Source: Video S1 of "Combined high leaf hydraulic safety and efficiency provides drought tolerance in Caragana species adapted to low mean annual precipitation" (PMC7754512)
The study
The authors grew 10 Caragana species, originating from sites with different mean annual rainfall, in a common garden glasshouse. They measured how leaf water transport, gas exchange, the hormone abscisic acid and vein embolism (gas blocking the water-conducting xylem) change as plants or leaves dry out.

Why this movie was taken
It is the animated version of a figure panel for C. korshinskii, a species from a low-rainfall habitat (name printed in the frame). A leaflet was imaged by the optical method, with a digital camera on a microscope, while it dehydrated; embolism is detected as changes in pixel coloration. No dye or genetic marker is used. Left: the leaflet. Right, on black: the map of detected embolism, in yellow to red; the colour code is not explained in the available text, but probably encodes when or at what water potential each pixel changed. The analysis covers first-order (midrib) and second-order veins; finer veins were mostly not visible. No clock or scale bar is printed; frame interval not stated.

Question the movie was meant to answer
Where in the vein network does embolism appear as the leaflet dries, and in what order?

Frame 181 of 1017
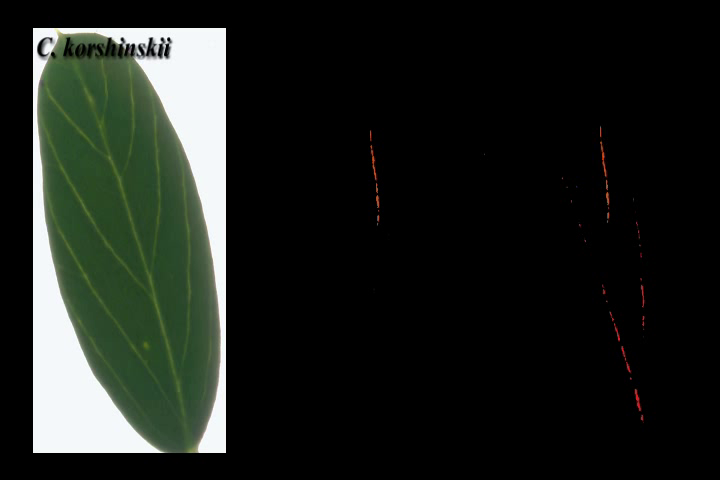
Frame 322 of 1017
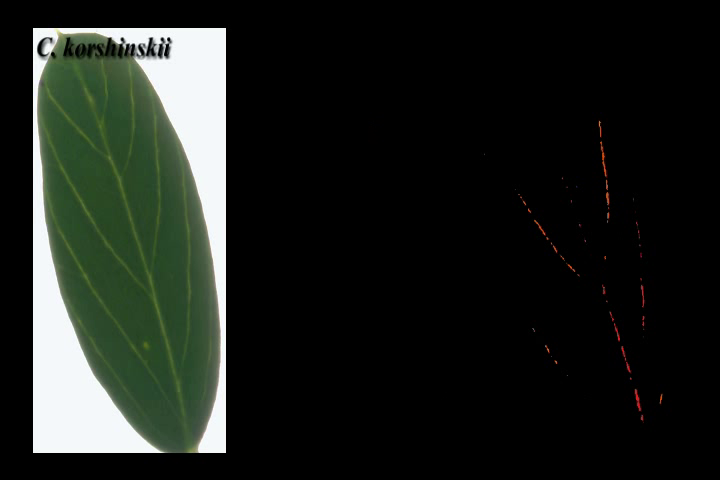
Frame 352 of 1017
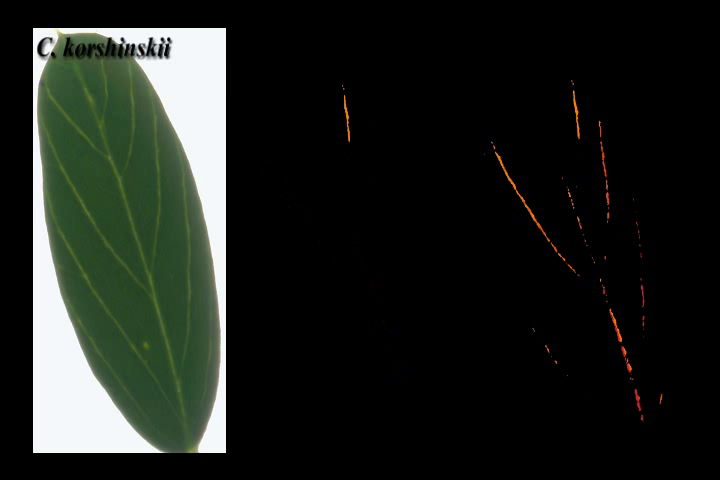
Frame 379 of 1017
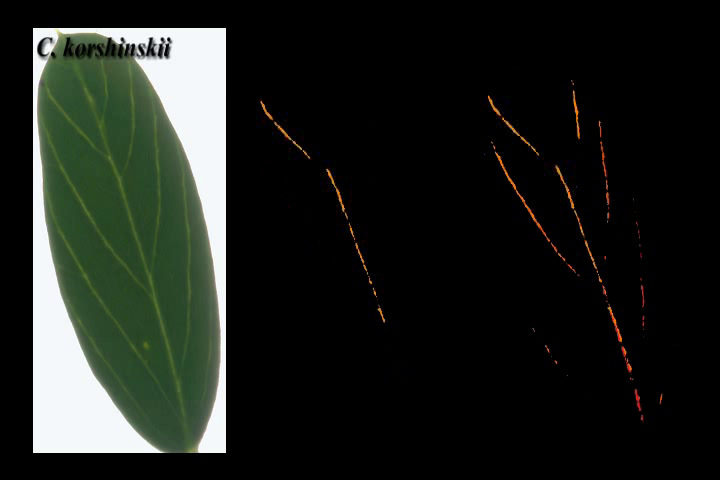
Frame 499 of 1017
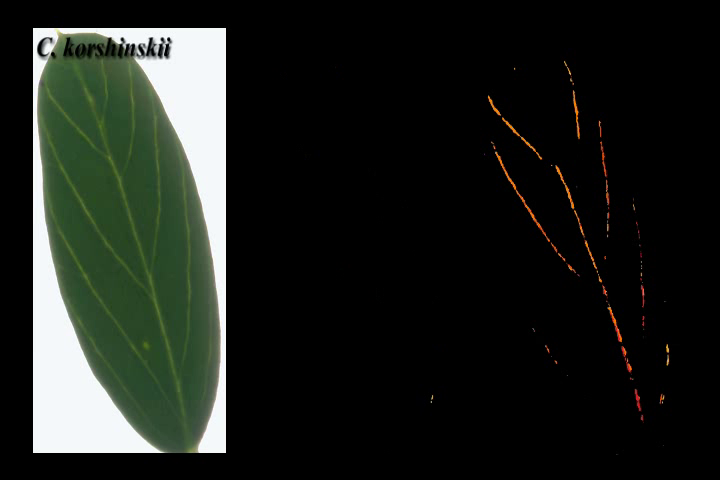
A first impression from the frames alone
Some branches fail together with a matching midrib stretch, others fail alone: possible hydraulic sectors. In four events (frames 81, 323, 379, 524) a branch and a midrib stretch are marked in the same event. The branch failures at frames 179, 351 and 521 add no obvious midrib. At frame 379 the midrib stretch begins almost at the branch junction and runs only basally, along the route that would supply that branch. Inference: particular bundles of midrib vessels continue into particular branches, so one gas entry removes one sector and spares parallel vessels. Coincident independent failures within one imaging step remain possible.

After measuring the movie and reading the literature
Side veins and matching midrib stretches fail together
In one drying leaflet of each of two Caragana species, gas sometimes appears in the same recorded image in a side vein and in the midrib stretch between that vein and the leaf base, as expected if some water vessels run from the midrib into one side vein, although no vessel was traced.

Vessel continuity, the cause proposed, cannot be tested here: no vessel was traced, and even the leaf panel is a still picture. What can be tested is the geometry of the event maps.

If certain vessels run from the leaf base along the midrib and out into one side vein, losing that path should mark an elbow: the side vein plus only the basal side of the midrib. Free exchange between all midrib vessels predicts no such bias.

The reported events are real marks. At frames 81, 323, 379 and 525 a side vein and 157-364 midrib pixels appear together; at 179, 351 and 521 the midrib count is zero. In this leaflet 4 of 4 large midrib events coincide with a large branch event among 39 active steps (chance 4e-4).

The elbow holds for 3 of 4. At 323, 379 and 525 the midrib mark is almost wholly basal (166/12, 326/0, 282/0), and shifting the junction by 20 pixels does not change this. Frame 81 is undecided (95/106), and the next image extends its mark towards the tip. The midrib mark at 525 is detached from its branch. The same midrib rows are marked again later, as expected if parallel vessels survived.

One C. sinica leaflet gives the main support: 7 of 7 connected branch/midrib components, in 6 images, are mainly basal, or 10 of 11 when unconnected branches are included. It also speaks against a simple rule. One large midrib event has no branch, one pairing is wholly distal, and coincidence in time ranges from p=0.001 to 0.41 with the pixel cut-off.

The 'alone' class is thin. The 521 branch joins where the map is nearly blank and is followed by a midrib event about one image later. That leaves two branches, whose marks stop about 55 pixels short of their junctions; an undetected midrib vessel would look the same. Position across the midrib shows no left/right sectors.

The paper states that embolism went from midrib to second-order veins, and Fig. 6a plots coinciding and second-order-only steps. Figs S7 and S8 add no spatial information. The nearest paper opened, PMC10022613, reports repeated midrib cavitation and redundancy. The basal bias is what remains, and ordinary leaf anatomy would lead one to expect it.

Verdict: observation confirmed; path-like failure plausible in two leaflets; strict sectors and a real difference for 'alone' branches not shown.

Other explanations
1. Fast spread through a shared, connected network within one image interval, without special vessel paths (about 30%). For: connected veins are known to fail in dependence on each other (PMC12282127); midrib spots appear further distally one image after 81 and 323. Against: does not by itself predict the basal bias (3 of 4; 7 of 7).
2. Detection limit (about 35% for R2 or R3 being falsely 'alone'; compatible with the others): a midrib vessel too small, deep or already gas-filled. For: gaps in the map, marks ending about 55 px short of the junction. Against: 0 midrib px at threshold 40, at most 1 at 15. Needs raw images.
3. Independent failures sharing one image (about 10% as the full account). For: S2 coincidence is not significant at loose cut-offs (p=0.15 to 0.41), and failures cluster in time. Against: S1 4 of 4 (4e-4) and the basal bias.
4. Leaf movement or lighting artefact (under 5%): marks sit on single veins and leave others blank; raw images unavailable.

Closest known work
Nearest: PMC10022613 (opened, passages; Eucalyptus viminalis, optical method): midrib segments cavitated on average 9.4 times and major veins 4.5 times, read as vessel redundancy; midrib before major veins. Same: repeated failures in one vein while other vessels still work. Differs: no pairing of particular branches with their basal midrib stretch in the passages read.
PMC12282127 (opened, passages): embolism more likely when connected vein segments are affected. Differs: undirected neighbours, no basal-side test in the passages read.
PMC13501410 (opened, passages): usual order midrib, secondary, minor veins.
PMC13369018 (opened by keyword): conduit branching and fusion in leaves; no continuity test seen.
PMC11659941 (abstract only): segmentation between leaflets and rachis.
What is left as new: the basal-side bias of joint branch/midrib events. That bundles leave the midrib to enter side veins is established knowledge, so the bias is an expected consequence.

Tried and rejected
Left/right ordering of events within the midrib: offsets do not sort by side, and leaf movement is unverifiable. Checking raw leaf images: impossible, the panel is a still. Permutation of midrib tops against own-branch junctions, p=0.024 for 4 events: rests on eye-read junctions and two nearest-junction mismatches (81, 525), not relied on. Generalising 'large midrib events occur only with a branch event' to S2: refuted by image 107 and cut-off dependent. Scale-only registration failed, replaced. Distal midrib dots seemingly at frame 81 came from pooling with frame 85. S2 cumulative-map table replaced by the per-step map.

